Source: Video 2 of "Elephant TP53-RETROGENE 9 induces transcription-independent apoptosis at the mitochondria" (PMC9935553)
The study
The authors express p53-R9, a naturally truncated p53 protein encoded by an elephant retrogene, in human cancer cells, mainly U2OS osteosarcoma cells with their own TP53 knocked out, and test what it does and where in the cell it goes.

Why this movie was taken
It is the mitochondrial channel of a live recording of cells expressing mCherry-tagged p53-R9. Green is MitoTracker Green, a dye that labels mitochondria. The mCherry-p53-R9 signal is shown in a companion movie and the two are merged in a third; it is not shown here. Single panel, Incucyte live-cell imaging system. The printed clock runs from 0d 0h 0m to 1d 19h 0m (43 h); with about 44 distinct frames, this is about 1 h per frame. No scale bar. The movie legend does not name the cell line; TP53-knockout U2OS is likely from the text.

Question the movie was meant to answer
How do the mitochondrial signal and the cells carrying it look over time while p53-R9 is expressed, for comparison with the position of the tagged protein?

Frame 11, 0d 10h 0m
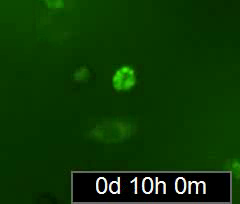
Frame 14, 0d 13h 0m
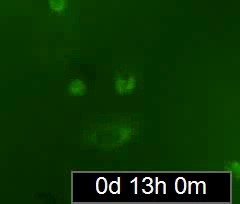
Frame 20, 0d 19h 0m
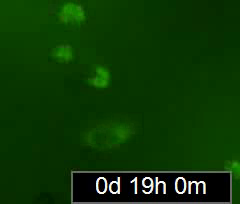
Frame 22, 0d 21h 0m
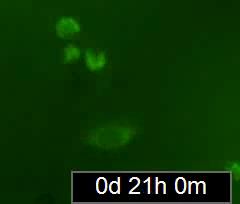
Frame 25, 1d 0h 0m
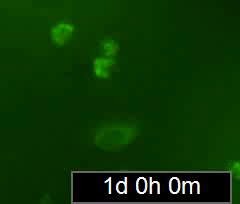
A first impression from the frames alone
A dead cell loses its label in two steps: none is lost at collapse, most is lost abruptly hours later, and the remnant keeps part of it for about 32 h. Seen: the beaded corpse is bright through 10 h, falls to about a third of its label by 11 h, partly recovers and keeps that label to the end. The lower cell's summed label hardly changes across its own collapse (notes). The companion mCherry movie, as reported in the notes, shows a bubble at 11 h and heavy mCherry loss by 12 h. Known: MitoTracker Green binds matrix proteins, so plasma membrane leak alone should not remove two thirds of it. Inference: either a large dye fraction is loosely held and escapes when the plasma membrane fails, or many mitochondria rupture or are expelled in the same hour while a resistant fraction stays. That would separate two mitochondrial pools at the switch from apoptosis to secondary necrosis. One corpse is seen leaking, so generality is unknown.

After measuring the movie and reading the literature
Dead cell's green dims as cell contents leak
In one dead cancer cell, the green signal falls by about two thirds in the same hour that its soluble red-tagged protein bursts out, but part of that green may be spill-over from the bright red protein, and the movie gives no support for two separate pools of mitochondria.

The tests that would settle this cannot be run here: there is no red-only control, red is clipped in the intact corpse, and no dye reports membrane potential or integrity. The case rests on one corpse.

A cell expressing mCherry-p53-R9 collapses at 7 h and stays bright in green until 10 h. Its green sum then drops from 49.1k to 19.4k at 11 h and 15.2k at 12 h. Neighbours do not dim, background is steady and green is hardly clipped. In Movie 1 the corpse changes in the same frame from a saturated body to a beaded remnant with a red bubble that soon fades, as in late membrane failure of an apoptotic corpse. The bubble carries a weak green excess.

Of two red-leak events, one shows this large green loss. The other, in a small body at 15-16 h, loses 25-34% and partly recovers, and it also moved.

The first reader's two pools are not supported. Beads and the light between them dim by a similar factor, and none of the later green peaks (31-79) reaches the dimmest earlier one (133). Peaks are also fewer, which a selective loss would predict, and single mitochondria are not resolved, so the idea is weakened rather than excluded.

Nor is the green purely dye. Early green/red ratios are alike in two cells, and in one the nucleus matches the cytoplasm, as spill-over or blur would give. Against large spill-over, the small body reads 0.015 at 5 h, though in a poorly updated frame, and 0.063 at 7 h, and it loses more green than spill-over predicts. The dye-only loss is 55-67% if spill-over is 0.02, but could approach zero if it is higher and red is heavily clipped. Partial loss of dye from the whole corpse plus some spill-over fits best; its mechanism is untested.

The long 'retention' is misread. The remnant regains to 22.9k, a corpse with no red signal goes from 9k to 23k and the living cell from 12k to 39k. Continued staining is the simplest account (inference; no dye protocol found). Neither collapse loses signal, but the upper cell's sum rises 1.6-fold, so sums are not dye counts.

The paper does not report this. Nearest is retention of MitoTracker-stained organelles in pyroptotic corpses while soluble protein leaves; dye loss before rupture is known for TMRM. What remains is one suggestive case and a caution about this movie's green channel.

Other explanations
1. Almost all of the drop is mCherry spill-over. For: early ratios, nucleus, bubble, model reaching zero dye loss. Against: bead contrast and peaks fall, small-body loss exceeds prediction, low ratio at 5 h. Red in the intact corpse is clipped, so its beads cannot be compared. About 15%.
2. Dye loss alone, no appreciable spill-over. For: pedestal and beads scale alike (0.36-0.41 and 0.32). Against: early ratios and nuclear green. About 20%.
3. Two mitochondrial pools, some lost whole and some resistant (first reader). For: fewer peaks (2-4 against 4-6) and smaller fitted area (387 to about 270 px). Against: 0 surviving peaks keep their earlier height, no bright green beads seen in the bubble. One corpse, single mitochondria not resolved, so not excluded. About 4%.
4. Focus, tilt, exposure, bleaching or autoscaling. Against: neighbours and background. About 1%.

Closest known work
NEAREST, PMC10611922 (passages read): in pyroptotic RAW 264.7 cells soluble proteins leave while MitoTracker-stained organelles stay. Same: soluble loss, mitochondria kept. Differs: pyroptosis, dye washed out, no partial dye drop in the passages read. Left as new: only a partial MitoTracker Green fall at the leak of one apoptotic corpse, with spill-over not excluded.
PMC6294780 (passages read): TMRM lost about 18-21 min before rupture in pyroptotic macrophages. Differs: potential dye, pyroptosis.
PMC10657445 (passages read): apoptotic cells become leaky as secondary necrosis; NINJ1 loss reduces LDH release, not Sytox entry. No mitochondrial dye in the passages read.
PMC13030966 (passages read): MitoTracker dyes, MitoTracker Green included, transfer between cells without mitochondria. Differs: astrocytes and neurons.
PMC6459836 (passages read): GSDME-N overlaps mitochondria and weakens MitoTracker Red. No corpse time course.
PMC8720079 (searched within): GSDME in secondary necrosis; no mitochondrial dye data found.
PMC12213397 (abstract opening only): P-gp pumps out MitoTracker Green.

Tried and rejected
Focus, tilt, exposure, bleaching: rejected by sums, neighbours, background. Smooth cytosolic overlay alone: not sufficient, beads dim too. Retention for 32 h: rejected as a reading because 3 of 3 followed objects gain green. Fixing the spill-over coefficient: the small body gives 0.015 at 5 h and 0.063 at 7 h, not settled. Whole-field pooled ratios gave negative low percentiles, so a coarse background fails and that test was uninformative. Second leak: found only in the small body, shallow, reversible, and confounded by movement.

